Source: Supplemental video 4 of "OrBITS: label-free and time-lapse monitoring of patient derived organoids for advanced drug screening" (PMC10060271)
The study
The authors develop OrBITS, software that uses a convolutional neural network to find organoids in brightfield images, and test it for following organoid size and death over time in multiwell plates and drug screens.

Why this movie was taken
To try the software, developed using lung organoids, on other cultures. Top row, four brightfield images, presumably panels 1 to 4 from left to right: patient-derived pancreatic cancer organoids, then spheroids of the human cancer cell lines NCI-H1975, HCT-15 and NCI-H460. No drug treatment is stated. Coloured overlays are the software's brightfield masks; different colours mark objects segmented separately. Below each image, a "Total Area" plot: total brightfield mask area (apparently white) and total green mask area (green), from Cytotox Green, a fluorescent cell death marker. The green fluorescence itself is not shown as an image. Images are 4 h apart; the plot's horizontal axis (0 to 30) has no unit and is probably the image number. No scale bar; area units are not printed.

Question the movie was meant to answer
How do the total masked area and the cell death area behave over time in each of the four cultures?

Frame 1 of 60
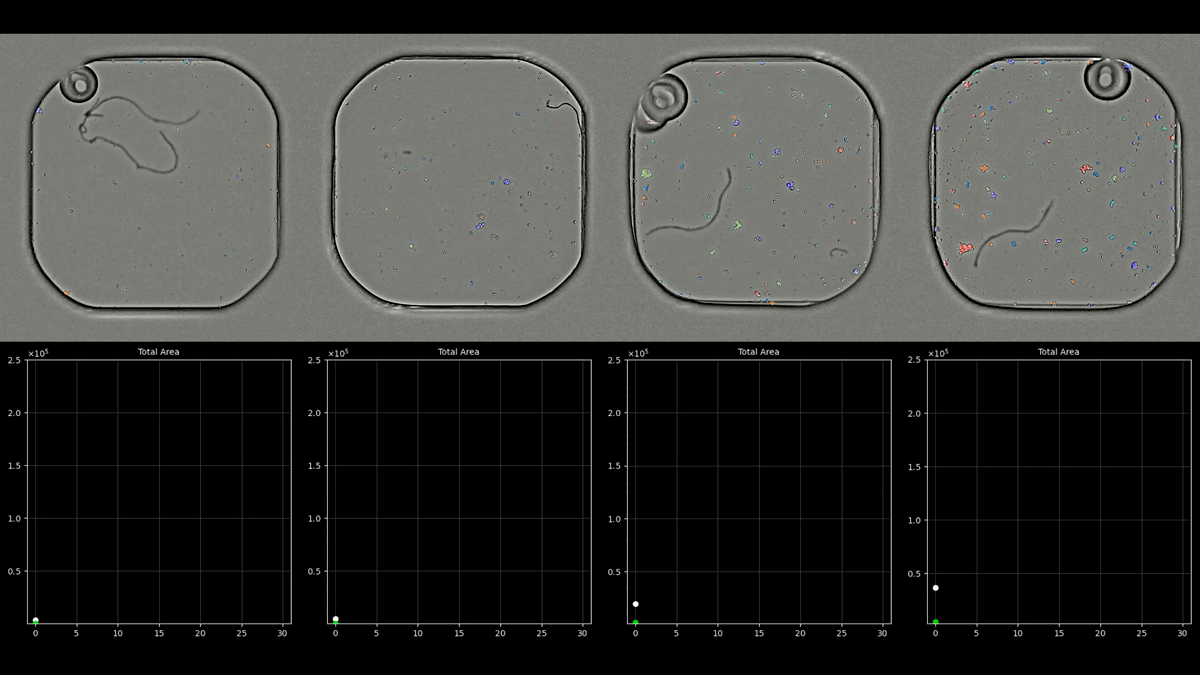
Four human tumour cultures are at the start of three-dimensional growth: pancreatic cancer organoids from a patient, then NCI-H1975 (lung), HCT-15 (colorectal) and NCI-H460 (lung) spheroids. In such cultures, epithelial cancer cells that cannot spread on a stiff surface divide and hold on to their neighbours through cell-cell adhesion, so single cells or small clumps become compact multicellular bodies. Projected area therefore rises with proliferation, but it also changes when aggregates merge, compact or fall apart. Cytotox Green tests the other side of the balance: dyes of this type are kept out by intact plasma membranes and bind DNA once a dying cell becomes leaky.

At present the cells are dispersed as specks and a few small clusters, with little tissue-like structure. The pancreatic and NCI-H1975 wells are nearly empty (masked area close to zero), HCT-15 covers about 0.2 × 10⁵ and NCI-H460 about 0.37 × 10⁵, including several irregular multicellular clumps. These differences probably reflect seeding, clumping and detection rather than growth rate; many isolated specks carry no mask, so area undercounts cells. Dead-cell area is near zero in the two sparse wells but already about 0.02 × 10⁵ in HCT-15 and 0.04 × 10⁵ in NCI-H460, roughly a tenth of masked area, so some cells were probably lost around dissociation and seeding. The long fibres and round bubbles are not part of the cultures.

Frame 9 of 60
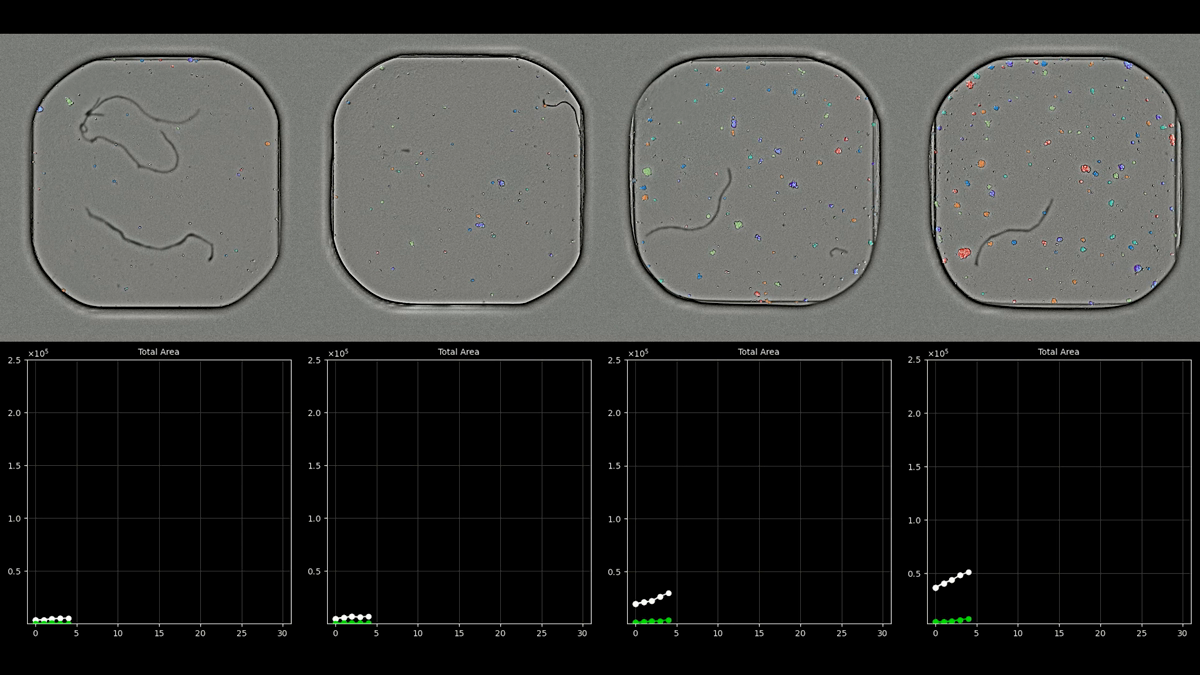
Over the first 16 h (five plotted points), the HCT-15 and NCI-H460 cells have begun building spheroids. Total area rises from about 0.20 to 0.30 × 10⁵ in HCT-15 and from 0.36 to 0.51 × 10⁵ in NCI-H460. Several ragged clumps now have rounder, smoother outlines, as expected when cadherin contacts and cortical tension pull loose cells together. Compaction alone would shrink projected area, so the gain probably reflects cell growth and division, helped by small clusters becoming large enough to be detected. A 1.4–1.5-fold rise within 16 h is plausible for lines that typically divide about once a day. HCT-15 speeds up over the last two intervals; a departing bubble may have uncovered some cells at the end, but the rise began before it left.

Cytotox Green area creeps up in both, most in NCI-H460, but stays far below total area, so a few cells are dying while growth dominates. The pancreatic and NCI-H1975 cultures barely change, suggesting few founder cells or a lag.

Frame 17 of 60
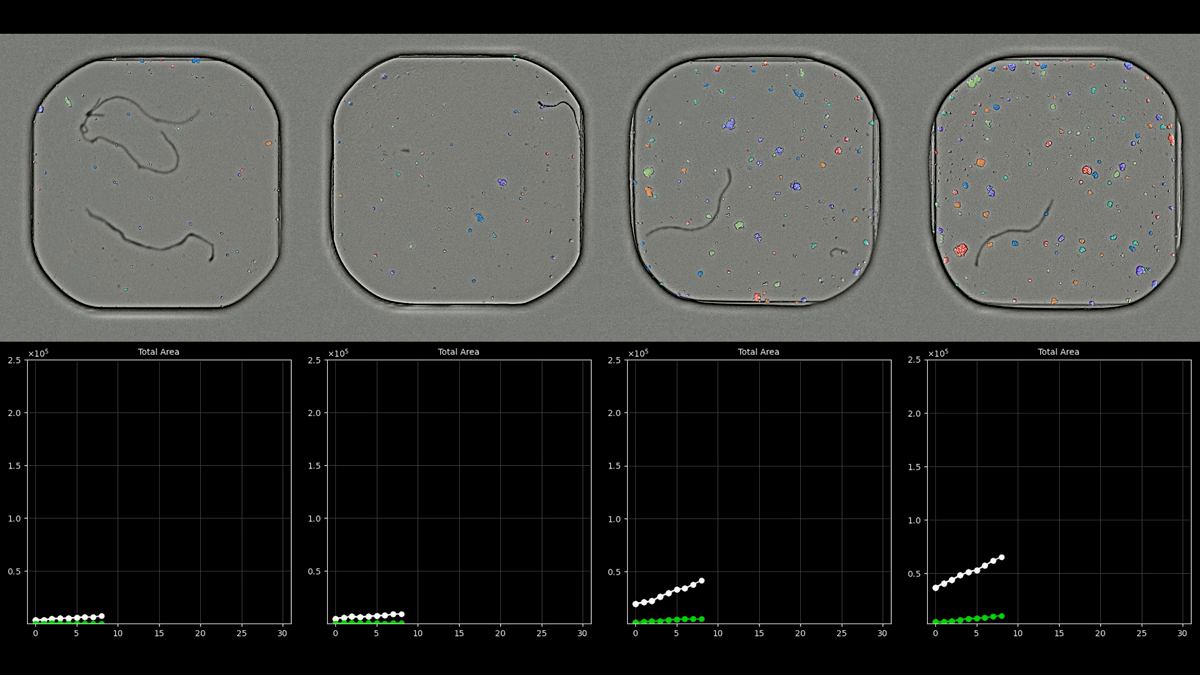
HCT-15 and NCI-H460 keep growing, and some of their small clusters now also join. Most clusters enlarge close to where they sit, which supports division within them, but aggregation contributes to spheroid size: in HCT-15 two clusters near the well wall become one body, and farther in an elongated cluster takes in its neighbour and becomes a lobed mass; near the NCI-H460 wall two neighbours also come to share an outline. Joining makes bodies larger without adding cells, so total area still mainly reports growth. By 32 h, HCT-15 area reaches about 0.42 × 10⁵, roughly twice its start, and NCI-H460 about 0.65 × 10⁵, or 1.8-fold. A compact sphere that doubles its volume gains only about 1.6-fold in projected area, so these gains could reflect more than one population doubling, though improved detection may contribute. NCI-H460's largest lobed clump is becoming rounder, consistent with tightening adhesion while its cells multiply.

Cytotox Green area nearly levels off in HCT-15 and rises slowly in NCI-H460, keeping pace with total area rather than overtaking it, so cell loss looks like low background turnover.

The pancreatic and NCI-H1975 cultures gain slightly, to just under 0.1 × 10⁵. In NCI-H1975, neighbouring small clusters now form one larger body, probably by joining. These sparse cultures are therefore slowly active, not static.

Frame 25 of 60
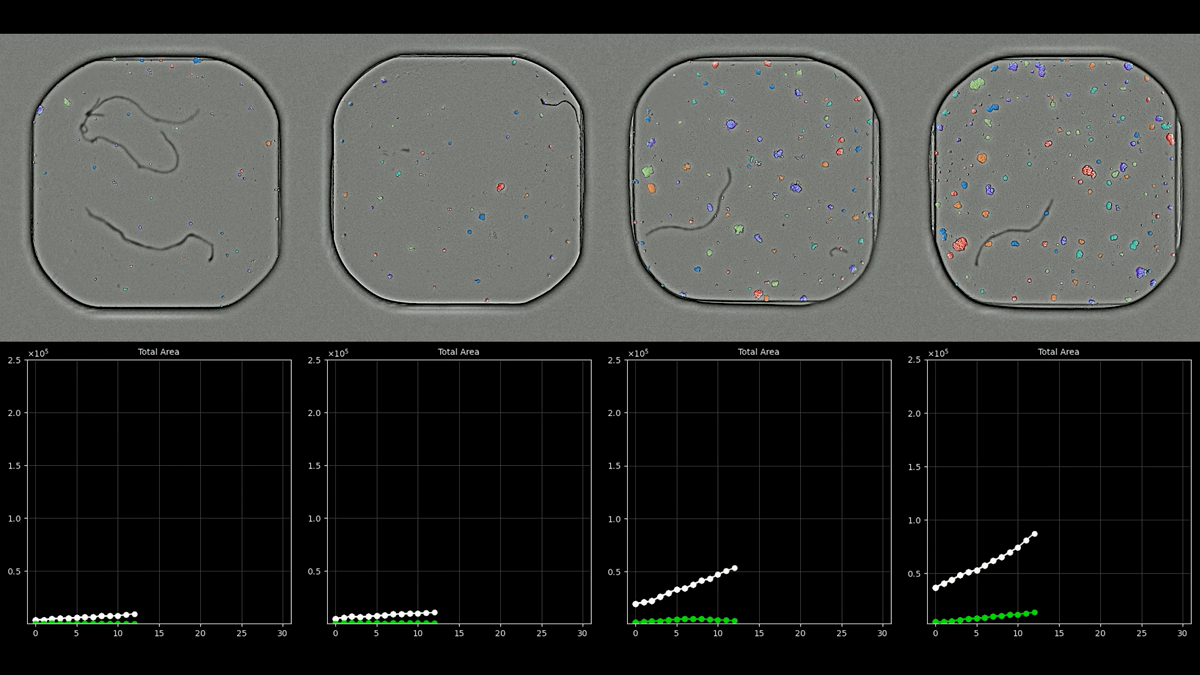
HCT-15 clusters that joined in the previous interval now compact into single spheroids. The lobed mass in the interior becomes nearly round and the joined pair near the wall loses its waist and becomes smooth, as expected if new cell-cell contacts and cortical tension minimise exposed surface; this supports real adhesion at those sites rather than mere overlap. HCT-15 area climbs to about 0.54 × 10⁵ by 48 h, so its relative growth is easing, though compaction itself would hide some gain.

NCI-H460 expands faster in absolute terms, from about 0.65 to 0.87 × 10⁵, with the steepest steps at the end. That 1.3-fold gain resembles the previous 16 h, as expected if most cells still divide and each generation adds more cells. For compact spheroids of constant shape it would mean about 1.5-fold more volume, or a doubling time near one day. More neighbouring clusters join, and a small one at the wall shifts inward toward the largest clump, so growth is not strictly in place.

Cytotox Green area rises gradually in NCI-H460, remaining between one-sixth and one-seventh of total area, but dips slightly in HCT-15. Dead cells do not recover, so early corpses are probably breaking up, losing their stained DNA or falling below detection, with few new deaths replacing them.

The pancreatic and NCI-H1975 cultures inch up to around 0.1 × 10⁵ with almost no dead area, suggesting slow growth from few founders rather than growth cancelled by death.

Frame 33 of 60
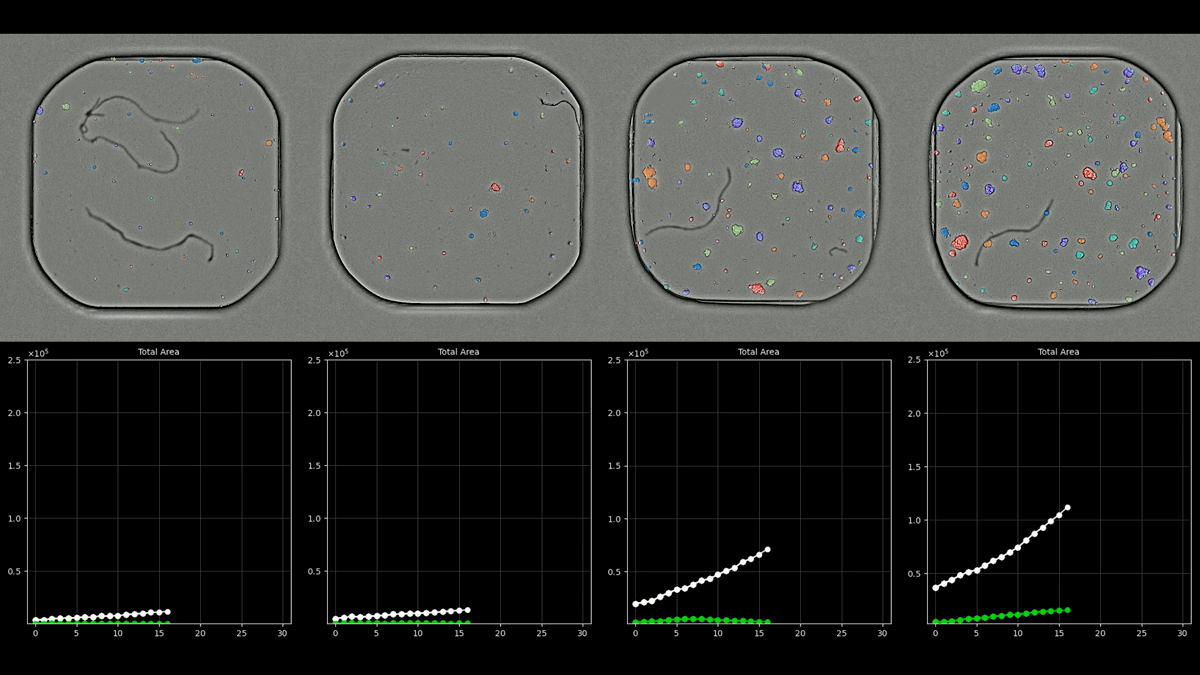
HCT-15 and NCI-H460 spheroids are still in sustained growth, and some now meet their neighbours. From 48 to 64 h, area rises from about 0.54 to 0.71 × 10⁵ in HCT-15 and from 0.87 to 1.12 × 10⁵ in NCI-H460, each about 1.3-fold. HCT-15's relative growth has therefore held steady, so the easing I suggested earlier has not continued. Near the HCT-15 wall, one spheroid shifts toward a stationary neighbour: between 48 and 60 h their centres come about a quarter closer and the gap halves while their radii barely change, and by 64 h they share one two-lobed outline. Movement, not swelling, thus closed this gap. Cells reaching across and pulling on each other could do this, as could sliding or tension in the surroundings. NCI-H460 clusters near the wall also become jointly outlined.

Cytotox Green area declines further in HCT-15 and rises only to about 0.16 × 10⁵ in NCI-H460, roughly one-seventh of the total. There is thus no surge of death to suggest nutrient or oxygen starvation, though dye may penetrate larger spheroids poorly.

The pancreatic and NCI-H1975 cultures edge above 0.1 × 10⁵ with almost no death, consistent with slow growth from few founders.

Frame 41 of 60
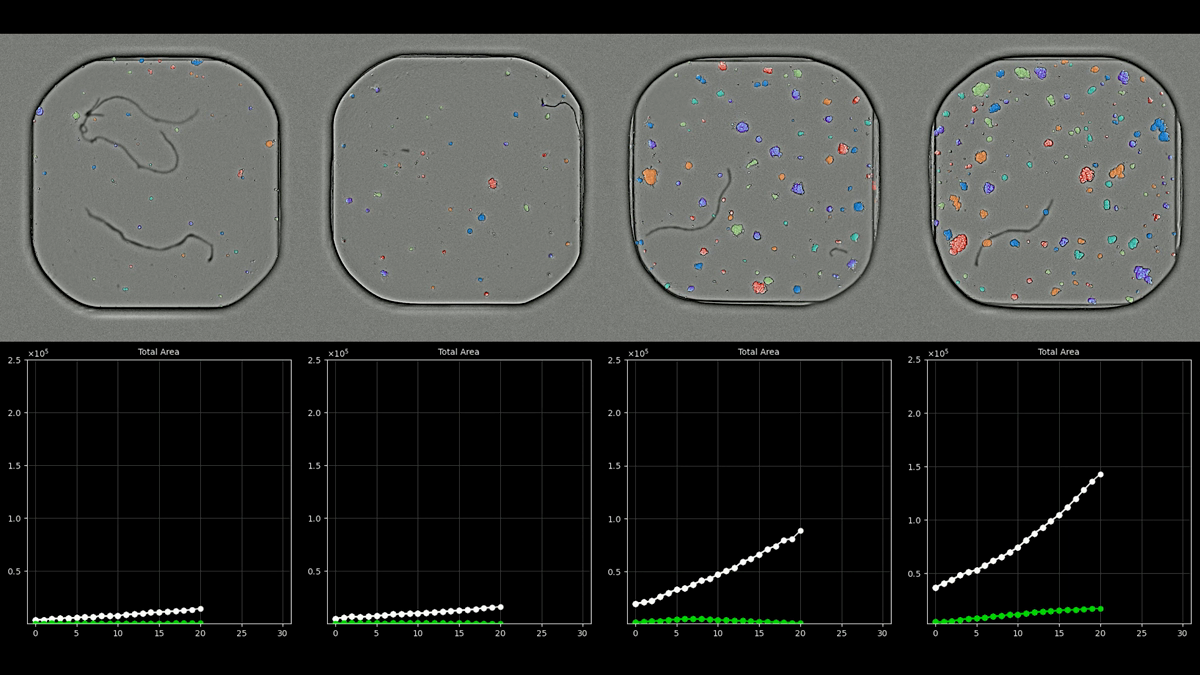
Spheroids in contact are now fusing as well as growing. In HCT-15, the two-lobed body near the wall loses its waist and becomes one broad spheroid, which supports adhesion and cell rearrangement after contact. In NCI-H460, a small cluster that had moved in from the wall attaches to the largest clump and is absorbed into its outline, while neighbours near the well centre and margin become joint, lobed bodies.

Net growth in NCI-H460 is pulling further ahead of death. By 80 h, area rises from about 1.12 to 1.43 × 10⁵, again nearly 1.3-fold, while Cytotox Green area flattens near 0.17 × 10⁵, now between one-eighth and one-ninth of the total. Most cells probably still divide, although poor dye penetration or loss of old corpses could hide death. HCT-15 reaches about 0.89 × 10⁵, roughly 1.25-fold; one nearly flat step followed by a larger one probably reflects segmentation rather than a pause in division. Its dead area returns to near zero, consistent with clearance of early corpses.

The pancreatic and NCI-H1975 cultures reach about 0.15 × 10⁵, roughly threefold their starts. My "slow growth" reading therefore confused small absolute gains with slow proliferation. One pancreatic organoid moves about two of its own diameters while its neighbours stay put, so it is probably migrating or rolling. In chick intestinal cultures, about one organoid in ten migrates and colliding organoids fuse (PMC6514079).

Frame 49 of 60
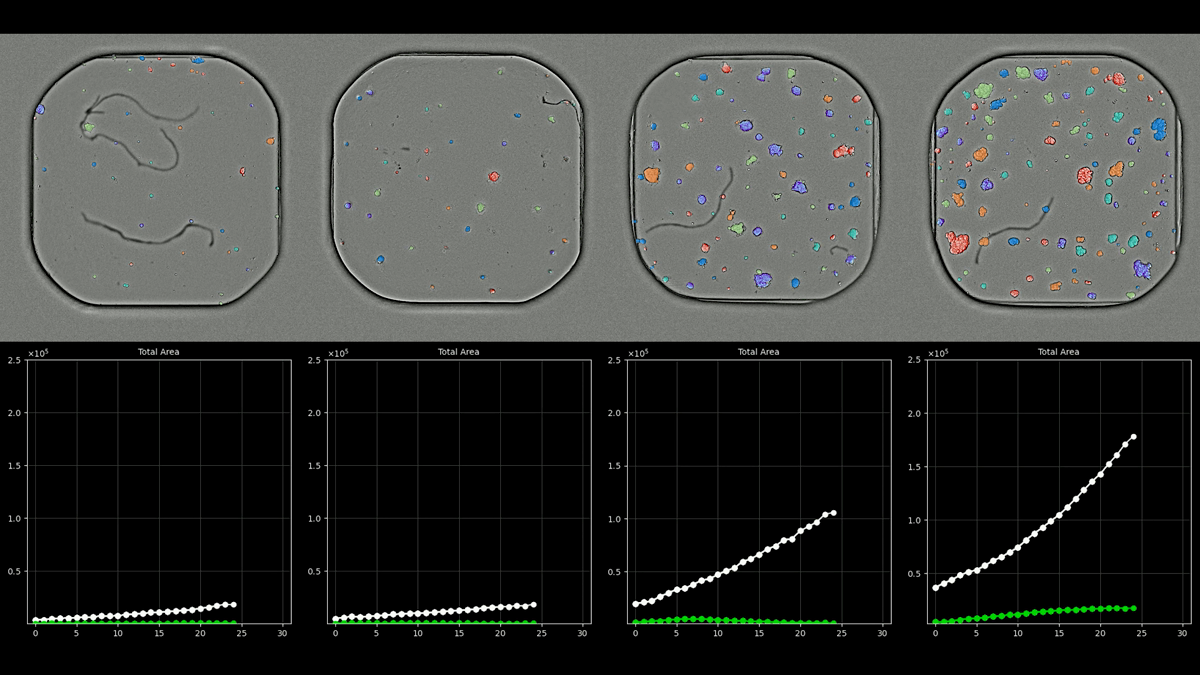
NCI-H460 spheroids are still expanding, but their relative growth may be starting to ease. By 96 h, total area rises from about 1.43 to 1.78 × 10⁵, nearly 1.25-fold, the largest absolute gain yet but a slightly smaller proportional one. Cytotox Green area stays near 0.17 × 10⁵, about one-tenth of the total, so extra death is an unlikely cause. More cells may be leaving the cycle inside larger spheroids, where nutrients, oxygen and space become limiting; however, contact and overlap between lobes would also slow area gain without slowing division. The largest clump takes in a second neighbour and becomes lobed again, so its irregular outline comes from a recent joining rather than from loosening cells.

HCT-15 reaches about 1.06 × 10⁵, roughly 1.2-fold, with almost no dead area. Its flat last step is too brief to call a plateau. At the margin, neighbouring spheroids are now outlined as one lobed body, and the pair that joined earlier remains a single broad spheroid.

The pancreatic and NCI-H1975 cultures reach about 0.18 × 10⁵ with negligible death. The moving pancreatic organoid travels on and now crosses the fibre, where its mask follows tissue rather than the fibre; it enlarges on the way, so it keeps growing while it moves.

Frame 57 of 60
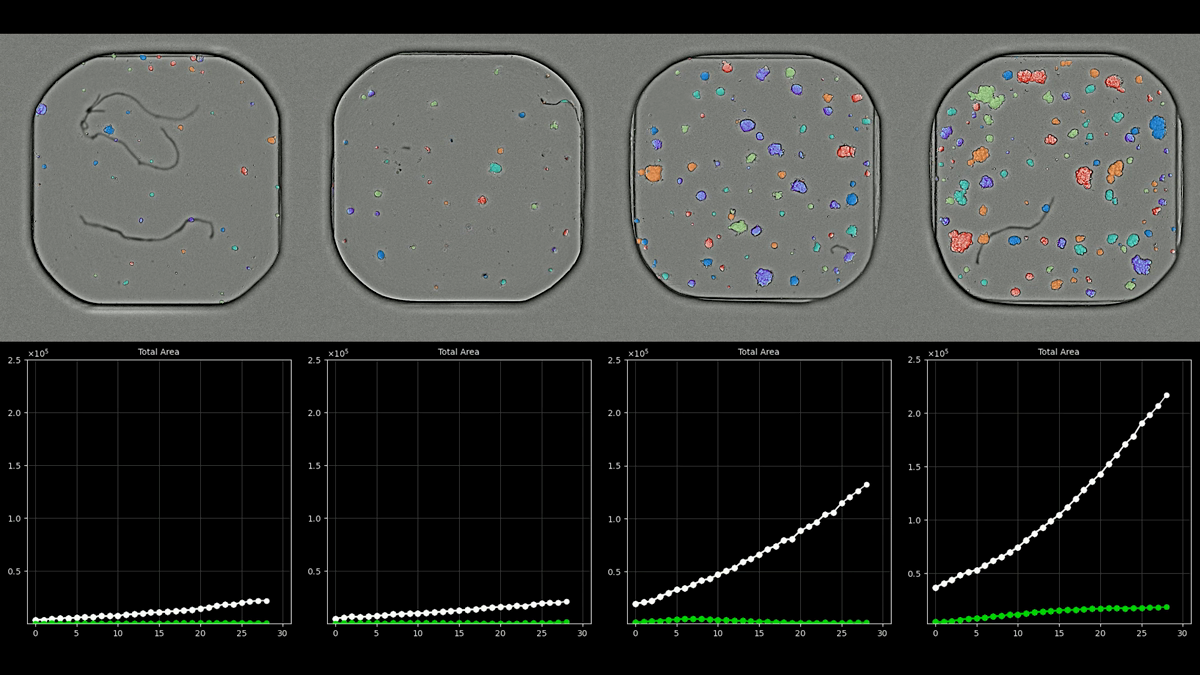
NCI-H460 is still growing, but its proportional slowing has continued. Area rises from about 1.78 to 2.17 × 10⁵ by 112 h, roughly 1.22-fold, after nearly 1.3-fold and then 1.25-fold. The square root of area, a rough guide to average spheroid radius, has gained about the same amount in each of the last three 16 h periods. Near-constant radial growth would fit division increasingly concentrated in an outer rim, but this is a guess: many neighbours, especially near the well margins, also join into lobed bodies, and overlap would hide area. Cytotox Green area stays near 0.18 × 10⁵, about one-twelfth of the total, so detectable death does not explain the slowing.

HCT-15 climbs from about 1.06 to 1.33 × 10⁵, 1.25-fold with almost no death, so its earlier flat step was not a plateau. A fibre leaving the well may have exposed a few cells, but growth continued afterwards.

The pancreatic and NCI-H1975 cultures reach about 0.21–0.22 × 10⁵. In NCI-H1975 the first clear signs of death appear beside continuing growth: from about 108 h one small compact body turns dark and another fades to a pale ring and loses its mask, while Cytotox Green area just lifts off its baseline. Some small clusters are probably dying, though the dye signal cannot be assigned to these two. The pancreatic organoid that crossed the fibre keeps moving into the well.

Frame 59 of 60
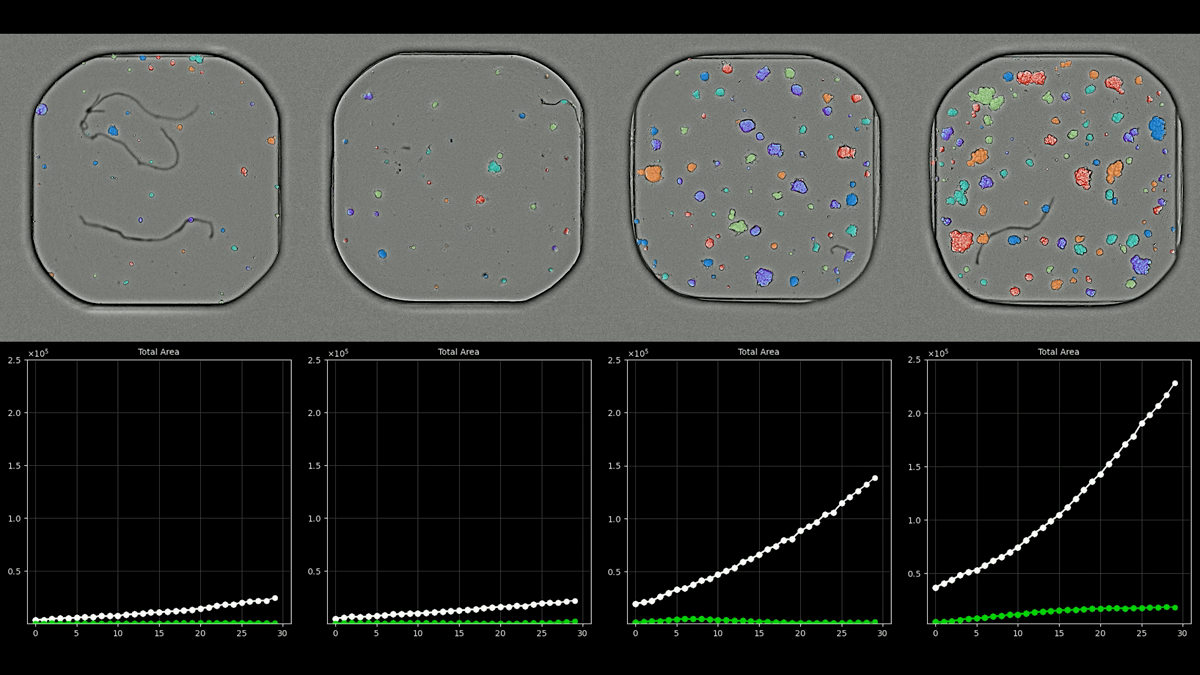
All four cultures are still gaining area at 116 h, so none has reached a plateau. In this 4 h step NCI-H460 rises from about 2.17 to 2.28 × 10⁵, a radial gain close to its recent average, and HCT-15 from about 1.33 to 1.39 × 10⁵. Near the well margin, an NCI-H460 spheroid that was outlined separately now shares one lobed outline with its neighbour. Growth or a small shift could have closed the gap, and the joint mask does not yet prove adhesion.

Over the whole movie, HCT-15 expands roughly 7-fold and NCI-H460 just over 6-fold, so NCI-H460's larger final area reflects its larger start, not faster relative growth. For compact, constant-shape spheroids, both imply about four volume doublings, although detection and overlap make that rough.

Cytotox Green area stays near 0.18 × 10⁵ in NCI-H460 and minimal in HCT-15 and the pancreatic culture, so detectable death is not limiting growth there. In NCI-H1975 it rises again to about 0.02 × 10⁵, roughly a tenth of the culture's own area, and the darkened and faded bodies do not recover; total area still inches up, so surviving clusters outgrow this loss. The pancreatic culture's jump to about 0.24 × 10⁵ coincides with larger masks at the well edge and may be partly segmentation.

